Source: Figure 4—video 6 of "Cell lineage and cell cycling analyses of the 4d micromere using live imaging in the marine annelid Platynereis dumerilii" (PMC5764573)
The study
The authors film live Platynereis dumerilii embryos and manually trace, in Imaris, the cells descended from micromere 4d, whose first division gives a left (ML) and a right (MR) mesoblast.

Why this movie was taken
It is one of a set from the same embryo (Sample A), each highlighting one sub-lineage of ML; here 5ml, one of the two daughters of ML's fifth division. Wild-type embryo, D quadrant injected at the four-cell stage with mRNA for HistoneH2A-mCherry (nuclei), mVenus-Cdt1(aa1-147) (nuclear cell cycle reporter) and EGFP-caax (membranes); all fluorescence appears grey, uninjected regions dark. Spots mark traced nuclei: blue, ML lineage; yellow, 5ml sub-lineage; orange, MR lineage (only partly traced); pink, putative primordial germ cells. Single panel, 3D confocal reconstruction, posterior view; the legend mentions a 360-degree rotation, which may be included. One stack every 10 min for about 12 h from 8 h post-fertilization, above 18°C (estimated 26–28°C). Clock shows elapsed h:min:s. Scale bar 20 µm.

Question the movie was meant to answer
When does the 5ml sub-lineage appear, how do its cells divide and move, and where do they lie relative to the other traced cells?

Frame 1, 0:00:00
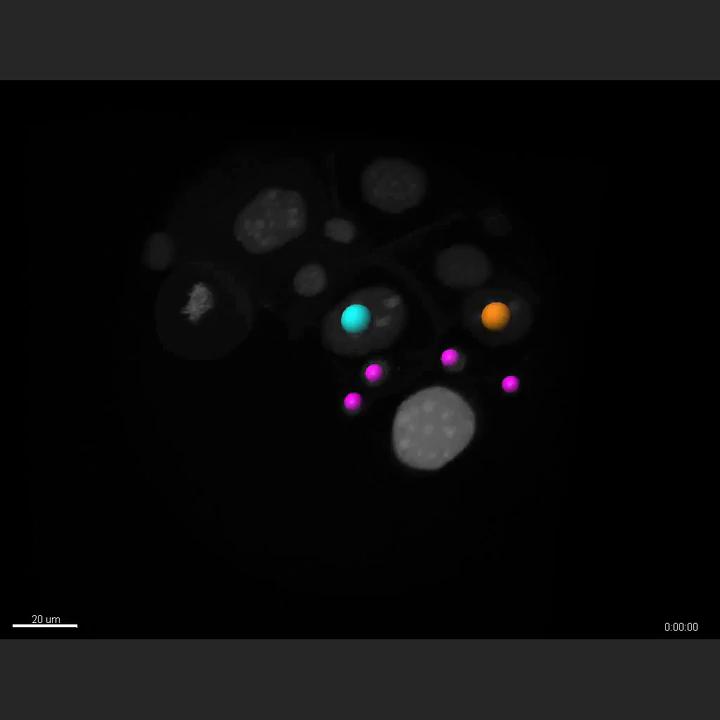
The D quadrant of this spiralian embryo builds most of the trunk: 2d descendants form ectoderm, while 4d splits into left and right mesoblasts, ML and MR. In *Platynereis* these act like stem cells, budding off daughters by repeated asymmetric division. The earliest small daughters are the putative primordial germ cells, and later ones supply mesoderm. The movie will ask when ML's fifth division produces 5ml, and how that daughter's descendants divide and settle.

At about 8 h post-fertilization 5ml does not yet exist. Each side has one large mesoblast and two small putative germ cells, so ML and MR have probably each completed two very unequal divisions before filming. The germ cell nuclei lie in two pairs close to their mesoblasts, and are far smaller than the ML nucleus. ML shows no metaphase plate and looks to be in interphase, with two bright bodies inside that could be dense chromatin or nucleolus-associated material.

The large, bright nucleus beside the germ cells is untraced; it probably belongs to the yolky macromere 4D. Another untraced cell, perhaps ectodermal, is rounded up with condensed chromosomes, so neighbouring lineages are cycling out of step with ML. H2A and Cdt1 share one grey signal, so brightness alone cannot stage the cycle.

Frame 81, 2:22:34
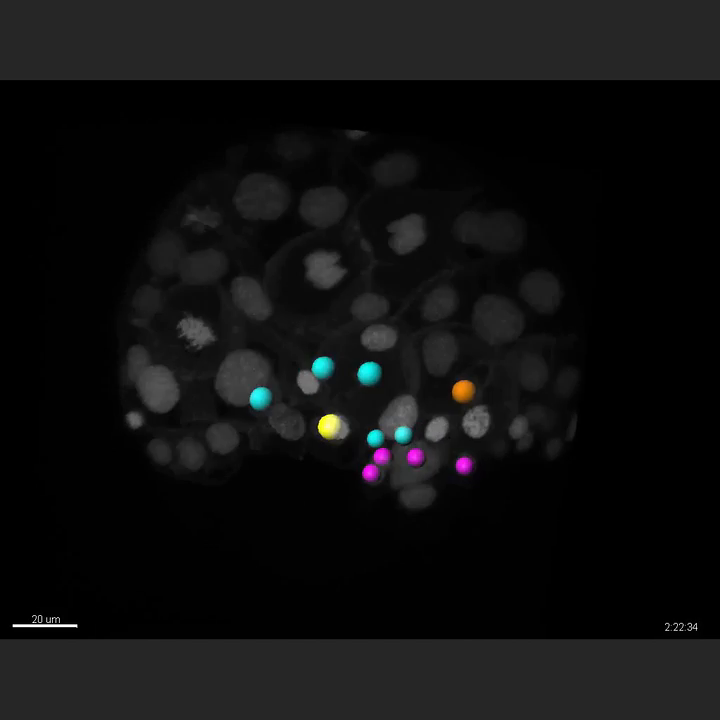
ML keeps budding like a stem cell. Two small daughters, 3ml and 4ml, appear by about 0:20 and 0:45, 5ml by about 1:10, 6ml by about 1:55 and 7ml by about 2:22. Intervals are therefore roughly 20–30 min, with one longer gap of about 45 min before 6ml. Judging by the spots, 5ml is clearly bigger than 3ml and 4ml, and 7ml is about as large as ML itself, so ML has moved from very unequal to nearly equal divisions. 5ml lies lateral to ML on the left and has stayed a single cell for over an hour, probably because it cycles more slowly than its parent.

6ml lies further lateral and is also still single. Companion tracings of the same embryo show that the newest large cell, 7ml, came from ML and not from a division of 6ml.

The four putative germ cells remain undivided. Three now sit close together, next to 3ml and 4ml near the midline. The putative 4D nucleus condensed its chromosomes around 2:00 and is now replaced by smaller nuclei, so it probably divided. Surrounding cells, probably largely 2d-derived ectoderm, have multiplied, and several are in mitosis.

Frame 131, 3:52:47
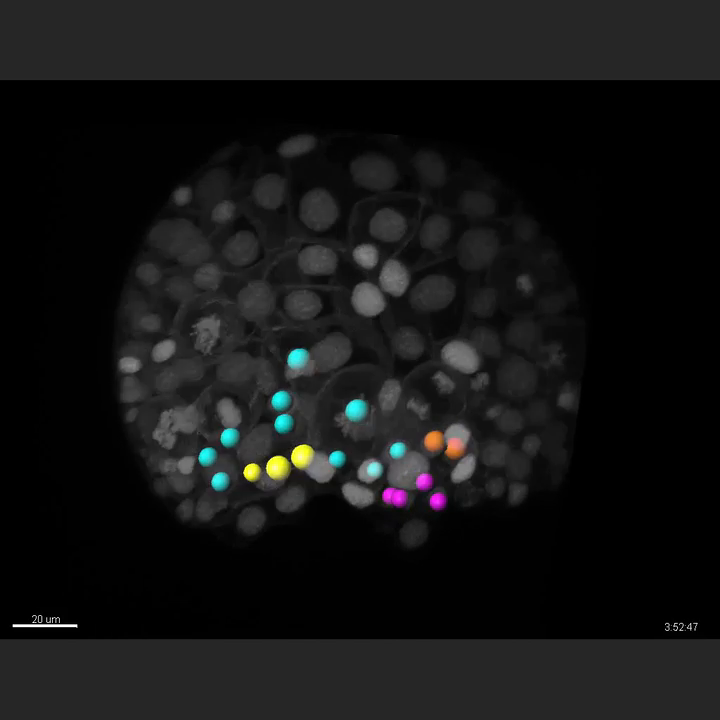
The 5ml lineage starts to proliferate. 5ml rounds up with condensed chromosomes at about 2:51, nearly two hours after birth, and by 3:05 has divided, apparently unequally, into a smaller lateral and a larger medial cell. By 3:52 three cells lie in a short row, most simply because the larger daughter divided again, more evenly, after 3:38. Sister cells thus already differ in cycle length.

ML makes its eighth division. Its chromatin is condensed at 3:05, and by 3:13 it has split into 8ml, a larger cell that stays in ML's old place, and 8ML, a somewhat smaller sister beside the germ cells; companion tracings of this embryo identify both. The large cell with condensed chromatin at 3:52 is therefore 8ml entering its own division, about 40 min after birth, not the mesoblast. 6ml and 7ml divide too. ML's progeny extend as an arc from midline to left flank, probably the incipient left mesodermal band, with the 5ml clone between the lateral cells and the small midline daughters. Cell birth and displacement both seem to contribute.

Beside 8ml, an untraced cell in anaphase may be its right-hand counterpart, slightly ahead of it. The four putative germ cells remain undivided but now cluster, the fourth having joined around 3:05.

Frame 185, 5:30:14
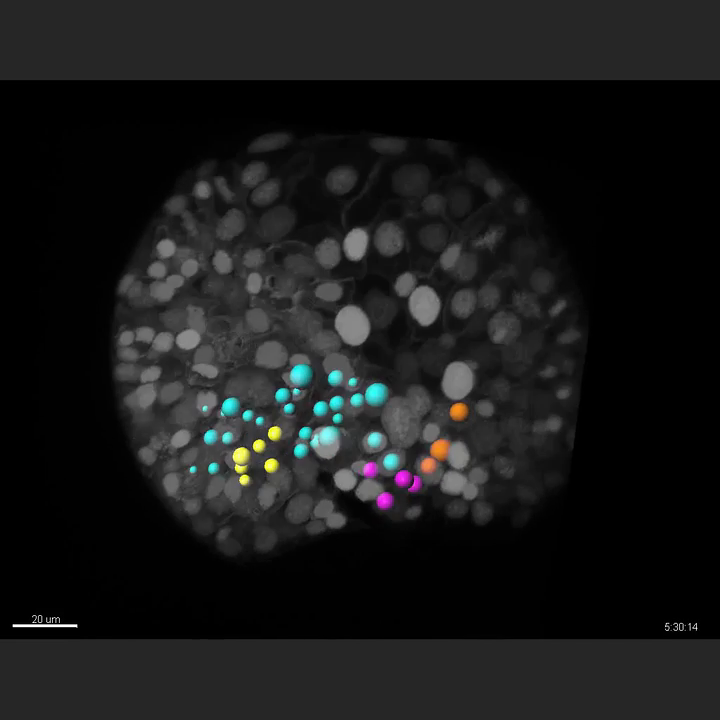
The 5ml clone doubles from three cells to six, with divisions still staggered. It stays at three until about 4:25, has four by 4:39 after the larger medial cell appears to divide, and reaches six by 5:15. The neat row folds into a compact, slightly more lateral group, which suggests varied division axes plus crowding by neighbours. I see no sign of dispersal: the six stay together within the left ML territory, bordered by other ML descendants.

8ml, not the mesoblast, is now the busiest large cell. It has a smaller lateral daughter by about 4:03, condenses its chromatin again at 4:39, 47 min after 3:52, and has divided by about 4:46, so it repeats its parent's habit of unequal, roughly 45-min divisions. 8ML, which companion tracings follow as the mesoblast, stays single beside the germ cells. ML's traced descendants more than double, so the growth comes from dividing daughters, thickening the arc into a broader probable mesodermal band.

The four putative germ cells still do not divide, staying clustered near the midline. That fits EdU pulses in this species, which label these cells only around 6–8 hpf (PMC3348064), and so an early arrest or a very long cycle. Left-flank nuclei, probably ectodermal, have become smaller and more numerous.

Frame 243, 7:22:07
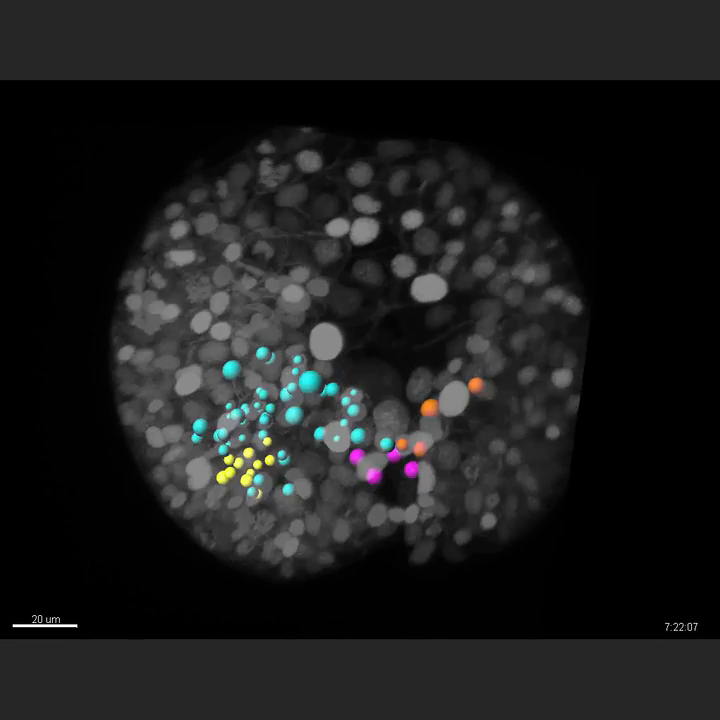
The 5ml clone goes through another round of division after a pause. It still has six cells at 6:13, then about seven by 6:28, nine by 6:49 and eleven or twelve by 7:04, after which the count holds. Doubling now takes nearly two hours, against roughly one for the previous step, so the cycle is probably lengthening. Division remains staggered, but the births fall within about 45 minutes. The daughters stay packed together, suggesting growth by local division, but the clone is also carried forward as a group: in a side view of the same embryo its distance anterior to the germ cells grows from about 39 to 48 µm.

Other ML descendants also multiply. A few, which companion tracings leave to 3ml or 4ml by exclusion, now lie along the clone's medial edge and touch it, while 6ml's progeny border its other side. The left band is thus becoming a mosaic of neighbouring sub-clones with limited mixing at the borders.

8ML, single beside the germ cells since about 3:13, divides only now, by about 6:50, far more slowly than the cells it produced; a traced MR descendant on the other side probably divides at nearly the same time. The four putative germ cells still do not divide, though they spread slightly around an untraced nucleus. Several large untraced cells beside the band enter mitosis between 5:48 and 6:49.

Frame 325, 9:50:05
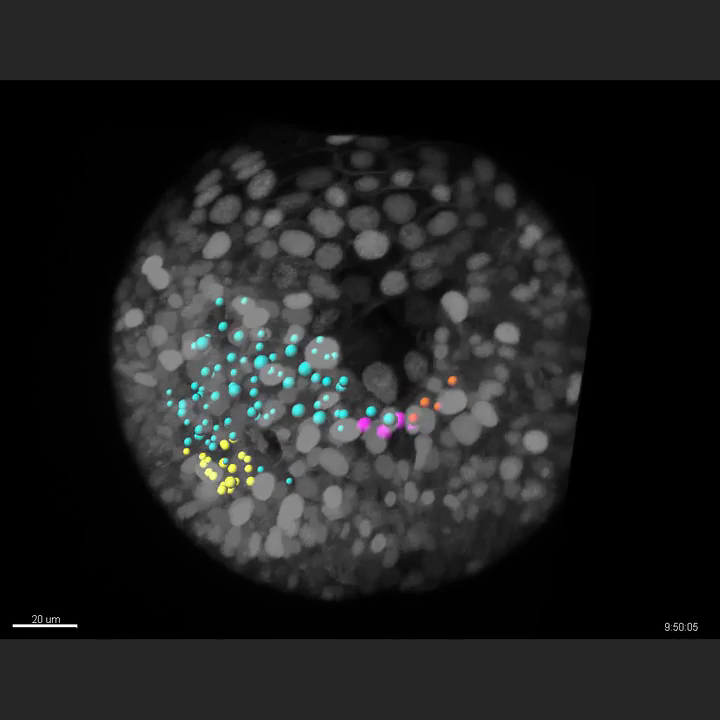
The 5ml clone enters another slow, partly synchronous round of division. It holds at about twelve cells until around 8:37, then reaches roughly sixteen by 8:59 and eighteen to twenty by 9:50, where overlapping cells make counts approximate. It has not fully doubled in over two and a half hours, which supports the lengthening cycle. The nuclei remain grouped and drift only slightly laterally, with one at the clone's lateral edge. The clone looks compact, about 20 µm across, only because its long axis lies in depth: a side view of this embryo shows it already nearly 30 µm long by about 9:05.

The rest of ML's progeny also multiplies and spreads away from 5ml, broadening the probable left mesodermal band and leaving the clone at one end. The two largest spots at 8:37 belong to the 8ml sub-lineage in companion tracings, and by 9:50 none stands out, so 8ml's large cell has lost its dominance. The mesoblast itself is modest and slow: 8ML's two cells beside the germ cells become three only at about 9:30.

The four putative germ cells still do not divide, and now form a short midline row between ML and MR descendants, having shifted about 12 µm dorsally relative to 5ml since 7:22. The unlabelled notch on their ventral side closes, probably as surrounding ectoderm converges over it, which could squeeze them together and inward; slight tipping of the embryo could contribute to the shift.

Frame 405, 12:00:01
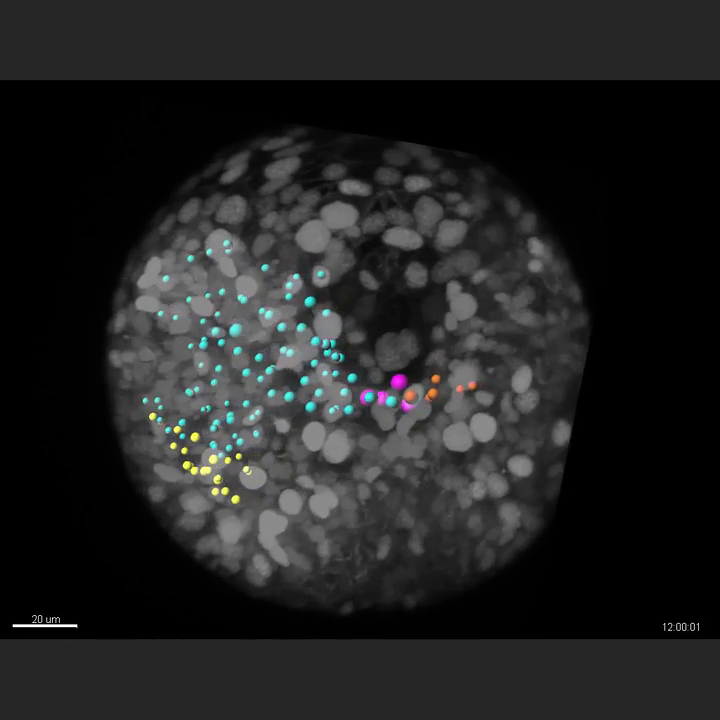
The 5ml clone spreads while its numbers level off. It still has roughly eighteen to twenty-one traced nuclei, but the group loosens from about 10:40 and by 12:00 is a curved string along the band's lateral edge, its leading cells furthest out on the flank. In this projection it lengthens from about 22 to 35 µm, but much of that is length that had been hidden in depth: a side view of the same embryo shows only about 28 to 35 µm over the same time, and combining the two views its overall spread grows by roughly 20%. Because numbers barely rise, some rearrangement or movement must add to division, but this is a modest loosening that continues a gradual trend, not an abrupt switch. Active migration, intercalation or stretching by neighbouring tissue could each contribute.

The other ML descendants also space out, extending the band away from 5ml. The clone stays at one end, mixing only at its border, mainly with 6ml's progeny, so lineage still predicts position.

The four putative germ cells again do not divide, supporting arrest or a very long cycle. One shifts toward the unlabelled area on their dorsal side, which remains open; it is not the ventral notch that closed earlier. 8ML's descendants among them reach about five or six, and the traced MR descendants also increase from four to about six, mostly after 11:24.

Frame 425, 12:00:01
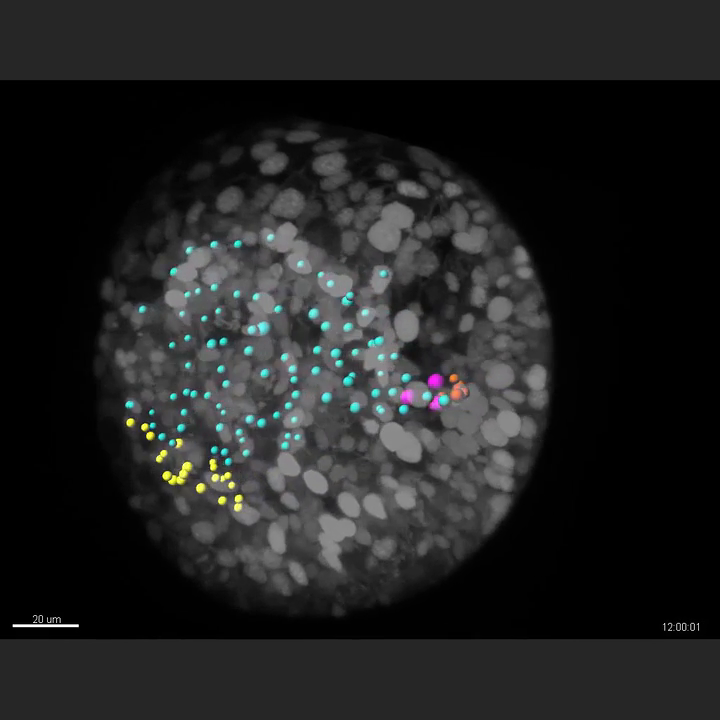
No development happens here: the embryo is held at 12:00, about 20 h post-fertilization, and the view rotates to bring its left side round. MR descendants seem to bunch and one germ cell drops from view only because they line up in depth.

The rotation shows how the left mesoblast's progeny sit in three dimensions. The germ cells and medial ML descendants sweep far across as the embryo turns, whereas 5ml nuclei barely move relative to its outline, so 5ml lies deeper from the posterior pole. The probable mesodermal band therefore runs from the posterior midline forward around the left flank, with 5ml along one edge. Companion tracings of this embryo show large daughters lying roughly in birth order from there, 5ml and 6ml anterior, then 7ml, 8ml, and 8ML's few cells beside the germ cells. That fits a posterior stem cell leaving early-born daughters ahead, as in other annelids.

The 5ml string now measures about 42 µm with roughly 21 nuclei, so its length was still foreshortened in the posterior view.

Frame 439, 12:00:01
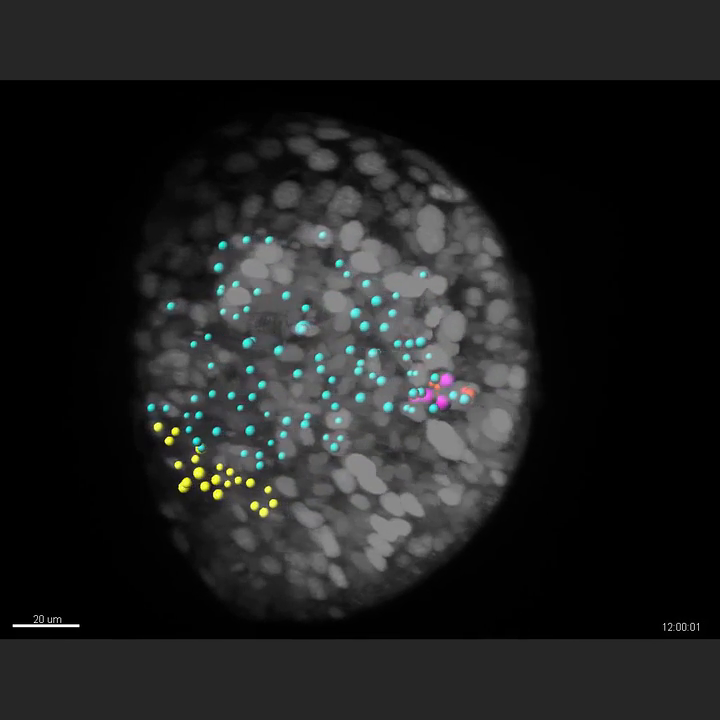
The embryo is still held at 12:00, so no cell divides or moves, and the continuing turn only tests its anatomy. With the left flank now facing us, the ML progeny form a broad, curved sheet. Nuclei in its middle shift across the view more than those at its margins, as expected if the sheet follows the embryo's curvature. This fits a left mesodermal band spread along the flank.

5ml occupies one edge and corner of that sheet, far from the posterior germ cells. Its roughly 21 nuclei span about 41 µm at both angles, so the string's length is probably close to real. One 5ml nucleus lines up with another ML descendant, so contact there is uncertain.

Several MR descendants shift opposite to the germ cells and pass behind them, placing them deeper, on the right side. The fourth germ cell partly reappears behind ML spots. The unlabelled gap has turned out of view, not closed.

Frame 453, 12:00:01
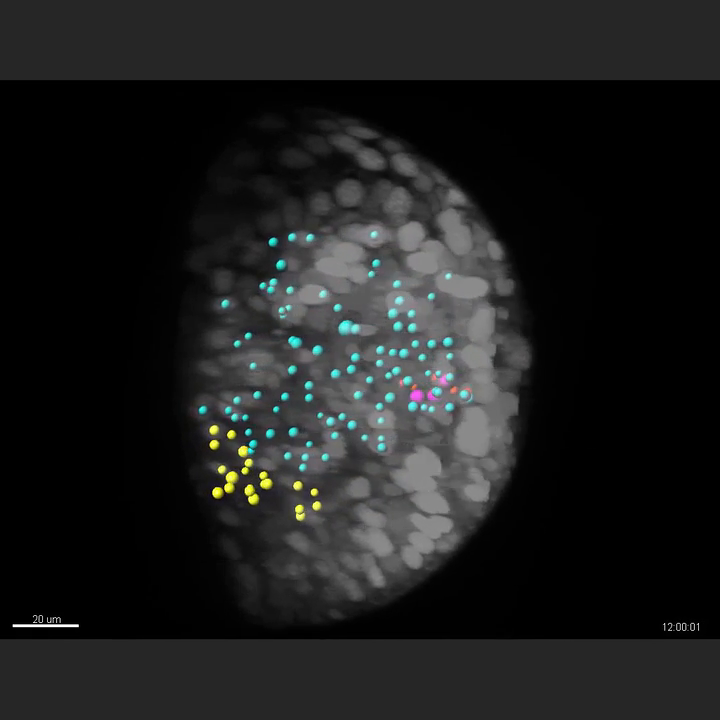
The embryo is still held at 12:00, so nothing divides or migrates, and the continuing turn only reveals how the clone is arranged in depth. 5ml now looks less like a single string: about five nuclei separate from roughly sixteen others as the view turns, because they shift further than their former neighbours. They lie at a different depth, so the clone probably spread as two unequal clusters. Its span falls to about 38 µm, so the 41 µm I took as close to real is itself view-dependent.

The 5ml nucleus that earlier overlapped another ML descendant still sits right beside it, and the two shift similarly, so that border contact is probably real. The germ cells stay at the opposite, posterior end of the left band, with one now hidden. Several MR nuclei again shift opposite to 5ml, supporting their place on the far, right side. The flattened anterior edge is probably the limit of imaging depth rather than the embryo's true boundary.

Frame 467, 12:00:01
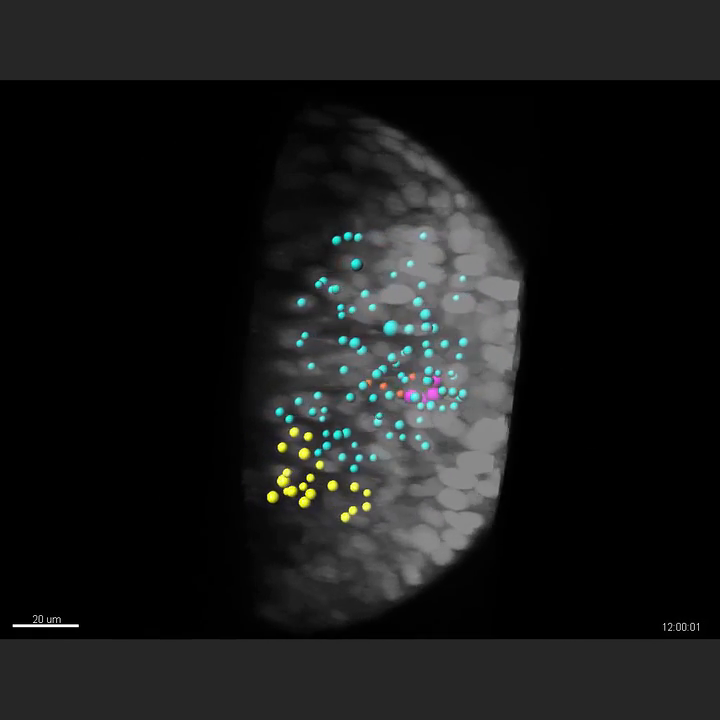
The embryo is still held at 12:00, so no cell divides or moves. The left side is now nearly in profile, showing how far the mesoblast progeny lie along the body axis. The 5ml nuclei sit roughly 15 to 45 µm anterior to the germ cells, but other ML descendants reach almost as far forward. The clone therefore occupies a corner of the probable left mesodermal band rather than its sole leading end.

One nucleus from the larger 5ml group now falls in the gap before the five-cell group, so my two separate clusters are better read as one loose, uneven clone. Its apparent span falls to about 31 µm, again from viewing angle.

Several MR nuclei shift opposite to 5ml and emerge anterior to the germ cells. This supports a matching right band extending forward on the far side, with the germ cells remaining posterior, near where the bands meet. Nuclei look stretched front to back, probably from poor axial resolution rather than real elongation.

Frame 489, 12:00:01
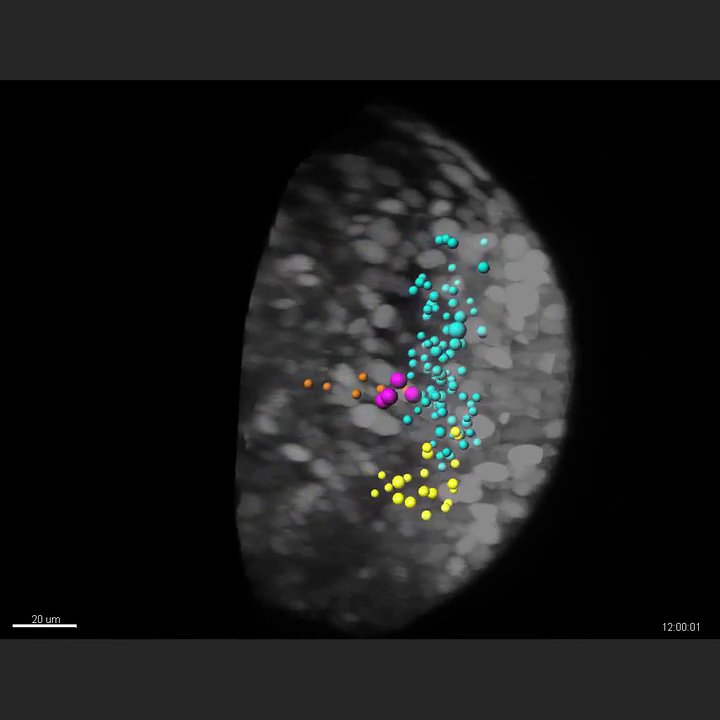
The embryo is still held at 12:00, so no cell divides or moves, but the turn past profile shows how the left mesoblast's progeny are layered. Most ML nuclei collapse into a strip about 22 µm wide and over 70 µm long, as a curved sheet would when viewed nearly edge-on. My earlier "thickening" arc therefore grew mainly by spreading in its own plane. Many untraced nuclei, probably ectodermal, lie between the sheet and the embryo's outer edge, which fits an internal mesodermal layer.

The 5ml clone stays at one end of the sheet. A few of its nuclei line up with the other ML progeny, but many project out of the strip, so this end probably bends around the embryo. The former five-cell group lines up closely with the rest, supporting one loose clone.

All four germ cells are now visible, between the ML sheet and the MR nuclei, which fits a posterior position where the two bands meet.

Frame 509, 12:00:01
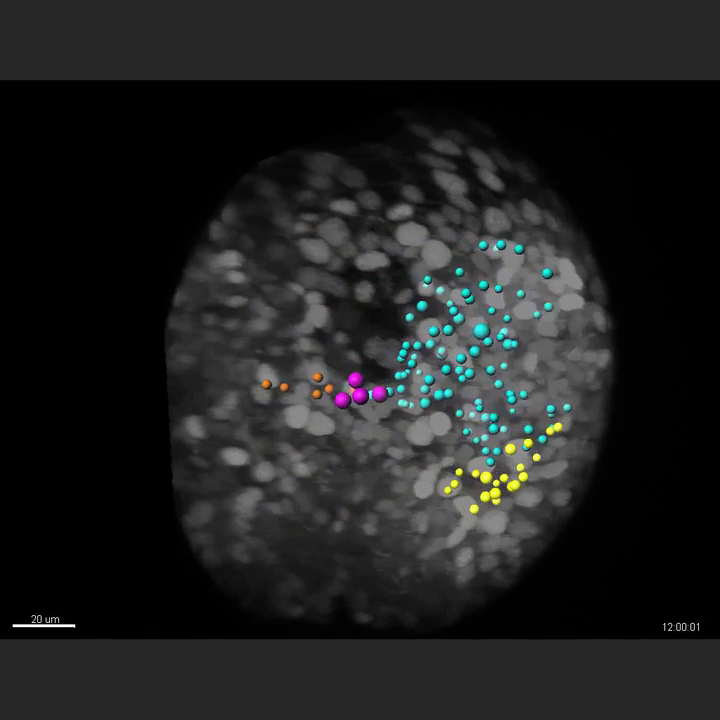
The embryo is still held at 12:00, so no cell divides or moves. The turn now seems to show the left mesoblast's progeny from the embryo's inner, anterior side. The ML strip reopens from about 22 to 55 µm wide while staying about 70 µm long, which supports a thin, curved sheet.

The 5ml nuclei form a curved row about 40 µm across along one lateral corner. Several touch or overlap other ML nuclei at one end, so mixing still looks confined to the border.

The germ cells sit between the MR nuclei and the sheet's medial edge, and the few ML spots reaching them are 8ML's descendants in the companion tracing. This strengthens their midline position where the two bands meet. The unlabelled gap reappears between the sides, probably tissue from the uninjected quadrants.

One ML spot in mid-sheet is clearly larger than its neighbours, but it belongs to the 7ml sub-lineage. If spot size follows nuclear size, one 7ml descendant stays large; this cell is not the mesoblast.

